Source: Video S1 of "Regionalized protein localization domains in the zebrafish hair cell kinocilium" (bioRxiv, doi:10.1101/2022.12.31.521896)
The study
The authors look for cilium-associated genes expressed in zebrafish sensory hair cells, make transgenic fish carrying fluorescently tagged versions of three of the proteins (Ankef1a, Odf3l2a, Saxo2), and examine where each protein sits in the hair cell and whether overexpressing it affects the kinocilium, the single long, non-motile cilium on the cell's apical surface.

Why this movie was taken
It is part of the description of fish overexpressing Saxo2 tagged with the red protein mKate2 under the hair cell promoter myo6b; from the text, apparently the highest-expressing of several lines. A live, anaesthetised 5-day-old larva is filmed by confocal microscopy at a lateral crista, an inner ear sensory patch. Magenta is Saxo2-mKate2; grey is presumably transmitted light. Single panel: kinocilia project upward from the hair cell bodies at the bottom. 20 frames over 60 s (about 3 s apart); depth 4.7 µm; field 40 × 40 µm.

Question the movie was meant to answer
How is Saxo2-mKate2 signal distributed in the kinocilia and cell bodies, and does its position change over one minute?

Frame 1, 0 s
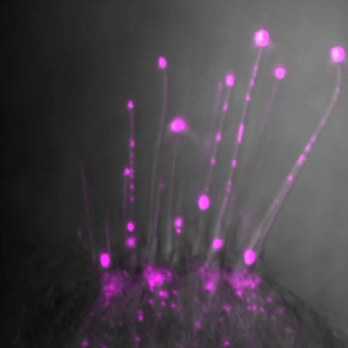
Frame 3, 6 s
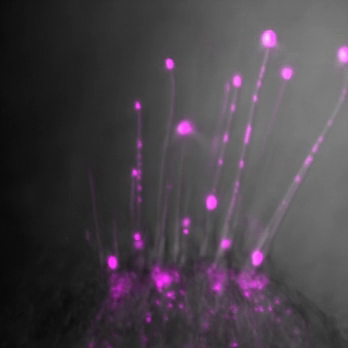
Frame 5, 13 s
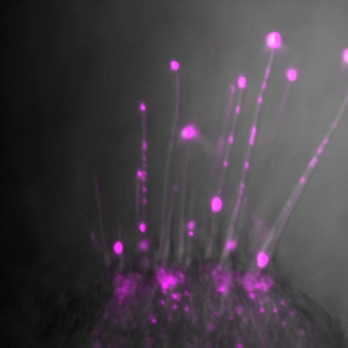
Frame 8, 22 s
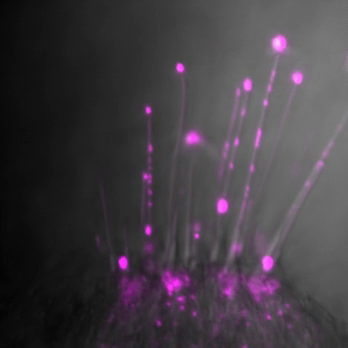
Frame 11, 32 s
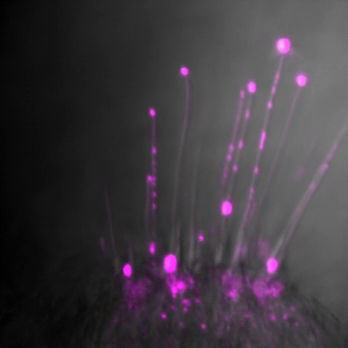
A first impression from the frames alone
Saxo2 bulb creeps, then apparently snaps to the kinocilium base. The bulb sinks only about 1.2 µm relative to a neighbouring tip over 0-25 s. It then drops about 3 µm by 28 s and is gone by 32 s, when a similar large deposit sits about 11 µm lower at the foot of the same faint shaft. The mean speed rises from about 0.05 to 0.9 to about 3.5 µm/s if this is one aggregate. Slow creep followed by acceleration fits failure of an attachment, then recoil or passive release, better than steady dynein transport. The bulb could be sliding along an intact axoneme. It could also be the end of a kinocilium or membrane tube that is itself collapsing or retracting. Neighbouring tips, beads and bulbs do not move. The final stretch was not imaged, so identity is inferred.

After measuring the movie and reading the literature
Protein bulb drops to base of sensory cilium
In one zebrafish inner-ear movie, 1 of 8 large lumps of overproduced cilium protein crept downward for 25 s and then dropped about 14 micrometres to the cilium bases within about 6 s, most likely along its own cilium; the cause is untested.

What could not be tested comes first. No axoneme or membrane marker, single slices, photoconversion or second movie are available, so neither cause nor fate of the kinocilium is settled, and the event is one of eight large bulbs in one overexpressing larva.

What is seen is clear. After drift correction, a bulb over the central hair cells creeps down at about 0.05 µm/s for 25 s (1.3 µm), moves 3.0 µm in the next interval, then disappears while an equally bright bulb appears 11.2 µm lower. Magenta signal in the upper box falls from 38 to 2 as the basal box rises from 3 to 37; two reference bulbs show no step. Saturation makes the balance approximate, but an accidental exchange through focus is improbable.

Supplementary Fig. S7B, by pattern, shows the same crista, with 1.5 px registration error. There the bulb ends a shaft with one bead, which the movie also shows, and the frame-10 bulb fits that shaft better than its neighbours. The final position does not help: it lies 0.3 µm from the left neighbour's mapped foot and 1.0 µm from the bulb's own. Travel along its own shaft is about 80% likely.

Sliding or collapse? The shaft bead keeps its height during the creep and faint signal persists afterwards. A right-hand bulb sits 6 µm higher in S7B than in the movie, on a shaft still visible. Against sliding, the central shaft's label fades before the drop and vanishes after it while two neighbours hold; focus drift may contribute. I give sliding about 60%, collapse about 30%.

The first reader's mechanism is partly supported. Slip followed by a fast run is real; acceleration within the run is not shown. Mean crista retrograde IFT is 1.55 µm/s. The nominal 3.5 µm/s exceeds this, but stack timing could lower it to about 1.8, so dynein is not excluded. The refractile streak moves with the bulb and is not a fixed tether. Neighbours are not still: a bead hops 2 µm both ways and a basal bulb jumps 1.8 µm and back.

The authors report bidirectional puncta, pointing to those on the left. In the passages and figures I opened they do not describe this drop; Figs 2, 5, 6 and S1-S5 were not opened. The nearest paper opened is the published source, PMC10299642; what remains as new is one large bulb's slip and return to the base. Fast volumes with a tubulin marker, in several larvae, would decide.

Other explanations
1. Bulb left the slab as another entered (about 6%). For: 4.7 µm slab, z-drift, bulb dimming 40.7 to 33.1 before the drop. Against: equal loss and gain in one interval after a 3 µm move, flat base box before and after, no step in 2 of 2 references, no large deposit at that foot in full S7B.
2. Kinocilium collapse, folding or retraction carrying its bulb (about 30%). For: shaft label gone after the drop. Against: the bead does not move axially, residual signal at the shaft, right-hand shaft still standing.
3. Dynein/IFT as contributor (about 40%). Crista retrograde IFT averages 1.55 µm/s (PMC11643619). Nominal 3.5 µm/s is over twice that, but if a z-stack fills each interval, two exposures may be up to 6.3 s apart, giving about 1.8 µm/s. One constant-speed run beginning just before frame 10 also fits, so acceleration within the drop is not shown.
4. Release from a fixed outside tether (about 10%). For: a refractile streak from the bulb is gone by frame 11. Against: it travels down with the bulb (x=198: y 138 to 152). It could be an optical shadow or an unlabelled extension, so that the bulb is truly terminal is also inferred.
5. Descent along the left neighbour's shaft or free in fluid (about 10%). For: final position is nearest that neighbour's foot. Against: the frame-10 position; my estimate of free sinking is only 0.1-0.2 µm/s.

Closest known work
Nearest opened: PMC10299642 (published source; passages): same fish line, reports bidirectional puncta. Left as new: one large bulb's creep and 14 µm drop to the base.
PMC11643619 (passages): IFT in zebrafish crista cilia, 0.68 µm/s anterograde, 1.55 µm/s retrograde; same organ, small IFT particles and not micrometre bulbs.
PMC3679542 (passages): beads on Chlamydomonas flagella ride IFT trains (retrograde IFT 2.96 µm/s), detach, diffuse, and recoil at about 20 µm/s; large cargo held, moved or released, but external beads in another organism.
PMC6699714 (passages): gradual shortening then sudden loss of mammalian primary cilia; similar two-phase timing, but the cilium is shed.
PMC5662288 (abstract only): IFT turnaround at the tip.

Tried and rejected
Stage drift (about 28 px in x) was removed and cannot make the drop. A global z-jump at frames 10-11: rejected, references do not step. The visible transmitted-light shaft as the bulb's own: rejected after registering Fig. S7B. Shaft disappearance as proof of collapse: rejected, the fade starts earlier and focus drifts. Final position as proof of the own shaft: withdrawn, it is nearer the left neighbour's mapped foot. Fixed tether: rejected, the streak moves with the bulb. Buckling of the shaft: the bead shifts about 2 px right (161.6 to 163.9) before the drop but the shaft at y=173 stays at 164, so not established. S7B positions also differ for other bulbs (one about 1.2 µm higher in the movie), so it is not simultaneous, and that it precedes the movie is inferred.

